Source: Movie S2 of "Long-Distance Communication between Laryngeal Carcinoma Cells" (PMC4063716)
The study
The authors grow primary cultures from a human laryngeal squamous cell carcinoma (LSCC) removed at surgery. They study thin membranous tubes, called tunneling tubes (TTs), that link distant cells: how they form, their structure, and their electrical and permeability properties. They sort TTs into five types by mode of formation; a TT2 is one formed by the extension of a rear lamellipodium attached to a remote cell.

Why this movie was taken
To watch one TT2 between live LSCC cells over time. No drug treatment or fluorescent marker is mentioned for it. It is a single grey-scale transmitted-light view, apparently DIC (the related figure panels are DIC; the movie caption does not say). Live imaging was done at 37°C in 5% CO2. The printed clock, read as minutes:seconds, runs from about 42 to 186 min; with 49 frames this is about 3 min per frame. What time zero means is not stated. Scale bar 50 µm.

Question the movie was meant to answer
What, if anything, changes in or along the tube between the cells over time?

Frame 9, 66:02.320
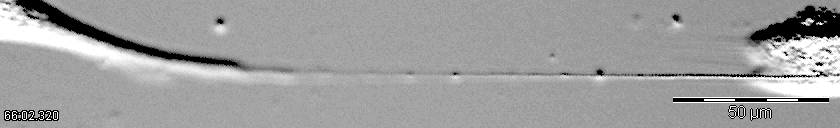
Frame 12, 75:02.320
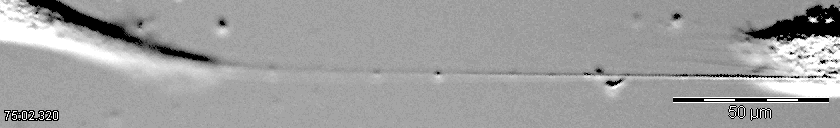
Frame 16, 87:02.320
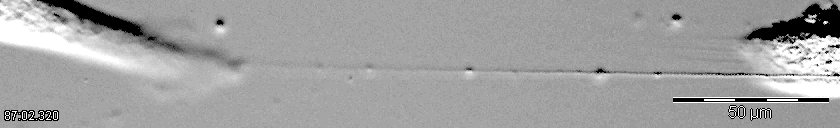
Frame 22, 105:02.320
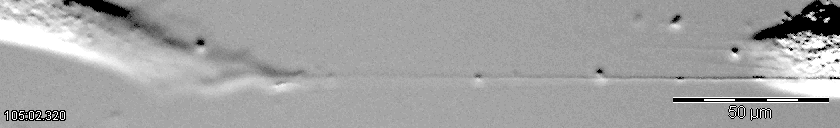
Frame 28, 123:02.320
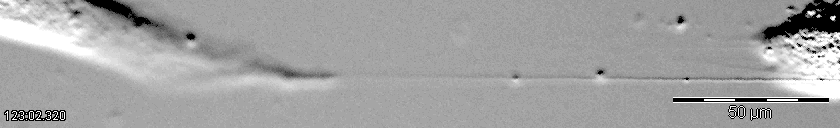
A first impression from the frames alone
Bodies start slowly in mid-tube and speed up toward the granular cell. Frames: several bodies share one speed profile that the notes treat as independent paces. The first creeps near the stuck body, then averages about 1.8 µm/min and crosses the margin at 2-3 µm/min. The third goes from about 0.5 to 2.5 to nearly 5 µm/min. A faint one creeps from 132 min, then covers about 15 µm in 141-147 min. The mid-tube body moves back and forth for over an hour, then runs at about 3-5 and finally 6-6.5 µm/min. The last body is still near the stuck body and is still slow. Inference: speed may depend on position along the tube more than on random motor pauses. The tube is darker, so probably thicker, toward the granular cell. A swelling on a tapered membrane tube could be drawn toward the wider end, or membrane tension or motor track density could be graded. Few bodies and 3 min sampling limit confidence.

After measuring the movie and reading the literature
Cargo on one cell-linking tube rides its stretch
On one thin tube linking two cancer cells, small lumps speed up towards one cell, and for the best-tracked 40 minutes they move in step while spreading apart at one common rate, as marks on a sliding, stretching thread would, rather than as independent cargo.

The bodies on this tube do start slowly in mid-tube and speed up towards the granular cell. I straightened the tube in every frame and followed seven bodies. Mean velocity climbs from about 0.45 µm/min near x 450-500 to 2.5 near that cell. The first reader missed a faint body that goes the other way, into the left cell, so motion diverges from a still point in mid-tube.

The limits come first. This is one tube. Another TT2, with labelled mitochondria, shows no stretch in the same test (S3), and S1 has too few clear bodies. Three of the seven bodies show no clear rise within their own tracks. The shared motion is well supported only in frames 9-22. Later, a fixed speed-position line predicts as well.

Within those limits, independent cargo is a poor account of the early movie. If each body rolled down a fixed taper or walked on its own motors, bodies tens of micrometres apart would not hesitate together. The left body, the mid-tube body and the first right-hand body do, with correlations of 0.73-0.89, and the agreement survives a test that keeps each track's own rhythm (p=0.0003). In 71 of 73 simultaneous pairs the body further right is faster (52 of 52 before frame 23), at a typical separation rate of 0.023 per minute. A test without tracking, stretching each kymograph row to match the next, peaks at 0.02-0.03 per minute and flips on time reversal, though it is nearly flat in the right-hand segment alone. Predicting left-out early steps, sliding plus stretch does best (error 0.39 µm/min against 0.65 for a fixed line), only just ahead of a sliding tube on which each body keeps its own pace (0.42).

So shared sliding is seen, even stretching is the favoured reading, and cause is untested. The tube fades early as stretching would predict, then stays level while bodies still separate, so only one layer may move. I could not tie the sliding to the right cell edge.

The paper shows this movie as cargo transport, presumably by myosin-Va, with no speeds in the passages read; Figure 7C is a still. Velocity gradients from stretch are known in axons. What is left as new is their two-ended, in-step form on one cancer-cell tube. Imaging at seconds with membrane and microtubule marks would decide.

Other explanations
1) Independent motors with pauses (paper: presumably myosin-Va). Against: early bodies shift in step and 71 of 73 pairs separate. For: late steps are poorly predicted by any model, and M's last run outpaces earlier bodies at the same places. Sole cause early about 5%; late about 30%.

2) The first reader's idea: a fixed speed field from taper, tension or track density. For: the tube is darker to the right; L goes to the nearer cell; late in the movie a fixed line fits as well as sliding plus stretch. Against: it does not give the joint early shifts and predicts early steps worse (0.65 against 0.39). About 10% early, 20% late.

3) Own pace of each body on a sliding track: error 0.42 against 0.39 early, so not excluded. About 10%; motors on a common moving core would look like this.

4) Cytoplasm draining into both cells inside the tube: a form of the preferred account; cannot be separated.

5) Stage drift or uneven frame intervals: stuck debris is fixed; uneven intervals cannot reverse motion. Under 2%.

6) Wrong linking: tracking-free test argues against it, but early B1 and parts of B2, B4 and B5 are faint (z 3.5-10).

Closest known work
Nearest: PMC3823856 (opened, passages): docked mitochondria show a velocity gradient along growing Drosophila axons, described as stretching like 'silly putty' fixed at the cell body. Same: organelles mark a stretching process. Different: one fixed end and a growing tip; here, motion diverges into both cells of a cancer-cell tube.

PMC5544698 (opened, passages): microtubules, docked mitochondria and phase-dense material move in bulk in neurites at 1-100 µm/h. Same: bulk motion. Different: unidirectional, neurons.

PMC11142150 (opened, passages): active-fluid model of such profiles in axons, crawling and dividing cells; not tunneling tubes.

PMC4476149 (opened, passages): granules and lipid droplets move both ways in endothelial nanotubes under tension; cytoplasmic streaming is suggested as possible. No strain or position-speed relation in the passages read.

PMC6334941 (opened, passages): theory of particles in a membrane tube that is itself stationary.

Left as new: bodies on one tunneling tube shifting in step while separating at about 0.023/min.

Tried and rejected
Stage drift and interval error: rejected. Time in place of position: 71 of 73 simultaneous pairs still separate. Dominance by M: erasing it keeps the peak.

Results that went against the reading: S3 peaks at zero strain; S1 gives no usable peak; right-hand segment alone is nearly flat; late frames no better than a fixed line; body-specific offsets nearly as good early; M, L and B5 show no clear within-track rise; B2-B3 residuals -0.23, M-B2 0.22; fitted strain near zero in frames 26 and 31 and negative in frame 35; contrast flattens; no link to the right margin, noisy detector.

